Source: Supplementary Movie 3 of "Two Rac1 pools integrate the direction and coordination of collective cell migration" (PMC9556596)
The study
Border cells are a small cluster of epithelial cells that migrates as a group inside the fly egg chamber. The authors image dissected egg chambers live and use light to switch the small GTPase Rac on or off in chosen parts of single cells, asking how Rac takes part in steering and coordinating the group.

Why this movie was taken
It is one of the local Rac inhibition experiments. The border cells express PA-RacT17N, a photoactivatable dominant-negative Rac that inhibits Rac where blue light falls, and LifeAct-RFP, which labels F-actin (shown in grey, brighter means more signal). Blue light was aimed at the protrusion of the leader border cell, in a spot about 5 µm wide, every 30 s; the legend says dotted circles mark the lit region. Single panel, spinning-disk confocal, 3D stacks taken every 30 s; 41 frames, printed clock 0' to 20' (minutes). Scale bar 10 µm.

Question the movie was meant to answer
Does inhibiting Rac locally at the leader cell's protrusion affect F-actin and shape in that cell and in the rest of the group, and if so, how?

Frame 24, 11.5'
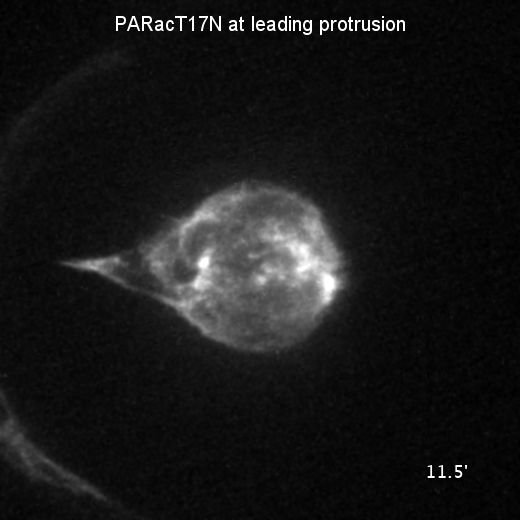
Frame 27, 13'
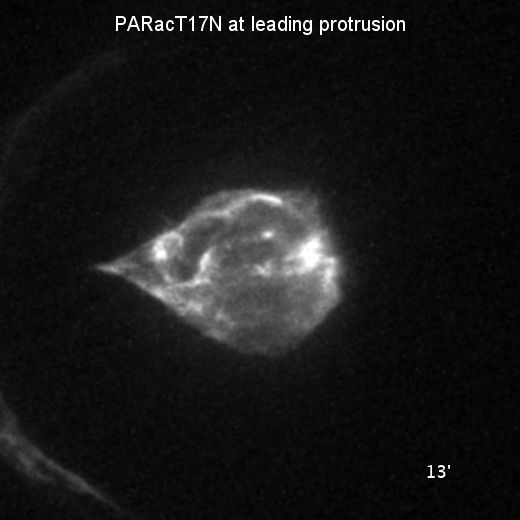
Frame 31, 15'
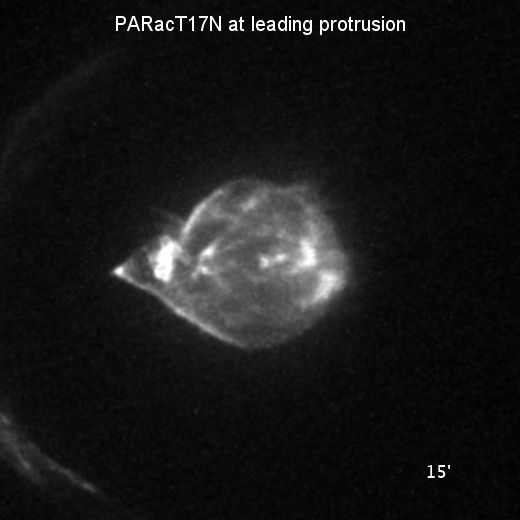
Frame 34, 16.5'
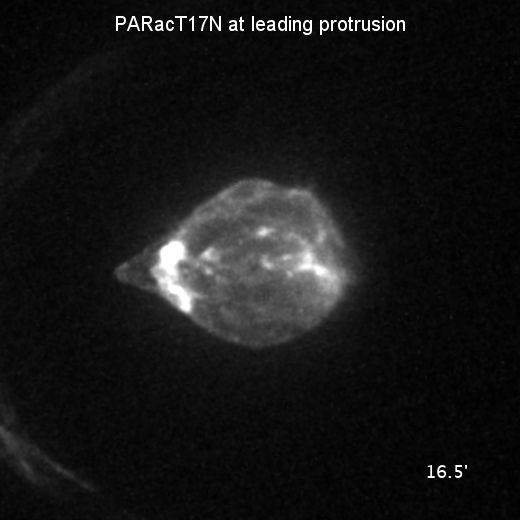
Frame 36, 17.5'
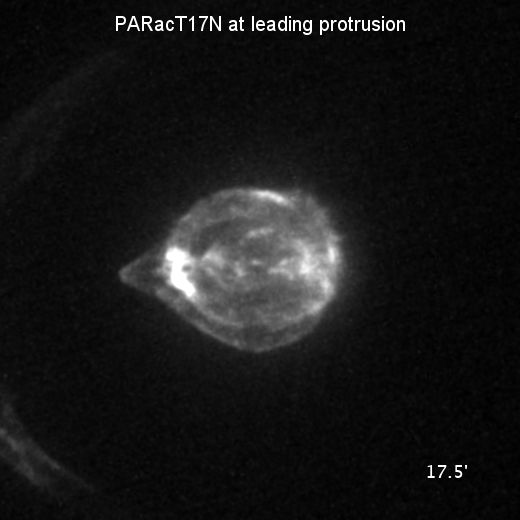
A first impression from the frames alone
The strongest F-actin structure forms at the cluster's rear, far from the targeted protrusion, in an ordered series: margin, ring, patch, band, foci. Seen: a diffuse margin beside the tail becomes a small ring by 13', a dense patch by 14.5' and a transverse band by 16.5-17', then splits into two foci by 19'. No comparable rear structure exists at the start. Known: border cells have peripheral actomyosin at the rear. Inference: losing Rac-driven protrusion at the front may let contractile actin build up at the opposite pole, reversing the group's F-actin polarity. Stray light, a spontaneous contact contraction or fold, or movement in depth remain possible.

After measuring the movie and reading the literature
Actin clump at group's rear as tail retracts
In the one fly border-cell group filmed while Rac was blocked at its front, a bright actin clump built up at the opposite end about four and a half minutes after the front had stopped pulling in, while the trailing tail shortened; whether the light caused it is untested.

This rests on one cluster. No other movie repeats the treatment, and no unlit or light-insensitive cluster with a retracting tail is available, so whether the light caused the event is untested.

A border-cell group has a leader with a forward protrusion, followers, and here a thin trailing tail. Rac was inhibited at the leader's protrusion. The front edge pulled in and stopped by 8'. From 12.5'-13', at every threshold tried, a very bright actin structure formed at the opposite end. It went from no clipped pixels to 784 at 17', against a front maximum of 442 at any time, and it was the brightest place in 12 of 12 frames from 15'. It passed from ring to patch to band and moved forward about 2-2.5 um. The final split into two foci depends on threshold. Overall brightness was stable, so it is not a display change.

The tail lengthened until 9.5' and then shortened by about 10 um. Rear actin rose 1.5-3 min into that shortening. I read it as actin condensing, probably contracting, at the tail base as the tail retracts (about 60%). Myosin, tension and cell ownership are inferred.

Two checks changed my view. Rear share of the whole signal peaked at 0.197, no more than its 0.19 at the start, which argues against a simple reversal. But the body edge shows a real late shift: rear sector 80 to 130, front sector 122 to 105, other non-rear sectors also falling. That goes against my first explanation, that this was only the densest part of a general cable strengthening; a general rise did occur, but before 12'. A fold or overlap in depth (about 20%) remains open because the ring has a dark centre and there is no z information.

Untreated Movie 1 has a bright rear margin with myosin rising and falling, so a contractile rear does not need the treatment. Movie 2, with cables inhibited, has no clump, only a weak rise in its last frame.

The paper reports strengthened cables and lost protrusions in ten clusters, and Fig. 3a prints this cluster's rear spots at 20 min without comment. Its quantification after this treatment is not split by position. Rear contractility in border cells is known (PMC6718686; PMC7200163). What is left is a focal, delayed, long-lived rear clump after front inhibition: modest interest, and testable in the authors' own ten clusters.

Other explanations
These split the cause as well as the form. (1) Fold, pile-up or overlap in depth as the tail is drawn in or cells rotate: about 20%. For: ring with dark centre; new concentric outlines 17.5'-20'; clump partly inside the edge. Against: grows over 4 min to 784 clipped pixels while neighbours do not brighten. No z data. (2) Densest part of uniform cable strengthening, the paper's stated outcome: about 10%; non-rear rim fell in the same window. Caveat: my rim is raw intensity, the paper uses cable/periphery ratio and discontinuity. (3) Light-independent local actin focus, a spontaneous fluctuation not tied to tail retraction: about 7%; front foci reach 442 clipped pixels at 3' but last about 1 min, the rear clump 7 min. (4) Stray light or LifeAct aggregate: about 3%; lighting a rear cable gives protrusions instead (Supp. Fig. 4a). Within the 60% best reading, light-triggered (the first reader's front-to-rear response) and spontaneous tail retraction cannot be separated; I put the triggered version at about 15-20% overall. Gain change or bleaching: rejected.

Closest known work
Nearest: PMC9556596 (source, opened): same cluster and treatment, general cable strengthening and protrusion loss; does not describe a rear clump, its delay or a late front-to-rear shift. Nearest other: PMC6718686 (opened in passages): border cell clusters contract at the rear, retraction events occur at the back of controls, pMLC2 enriched at the rear for detachment and at the front; no front Rac inhibition, no clump. PMC7200163 (opened in passages): actomyosin at the cluster edge contracts the whole group, RhoA rounds cells, Par-1 raises active myosin at the rear at detachment; genetic, steady state. PMC8547955 (opened in passages): myosin puncta on clusters live about 70 s; this actin clump lasts over 7 min. Left as new: only the focal, delayed, long-lived rear actin clump after front inhibition, in one cluster.

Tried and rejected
Gain or bleaching (median and total flat); duplicate frames (all differ); rear structure present from the start (a separate inner crescent); general cable strengthening as the explanation (non-rear rim fell while rear rose; my earlier preferred reading, withdrawn as main); full reversal from whole-rear share (0.19 at 0' against 0.197 at peak, so not shown by that measure, although the edge-sector measure does show a front-to-rear shift after 12'); clean splitting into two foci (threshold dependent); equal clump in the cable-inhibited cluster (absent, weak last-frame rise). Checks and the last part of 39 failed with errors and were redone as 17 and 41.

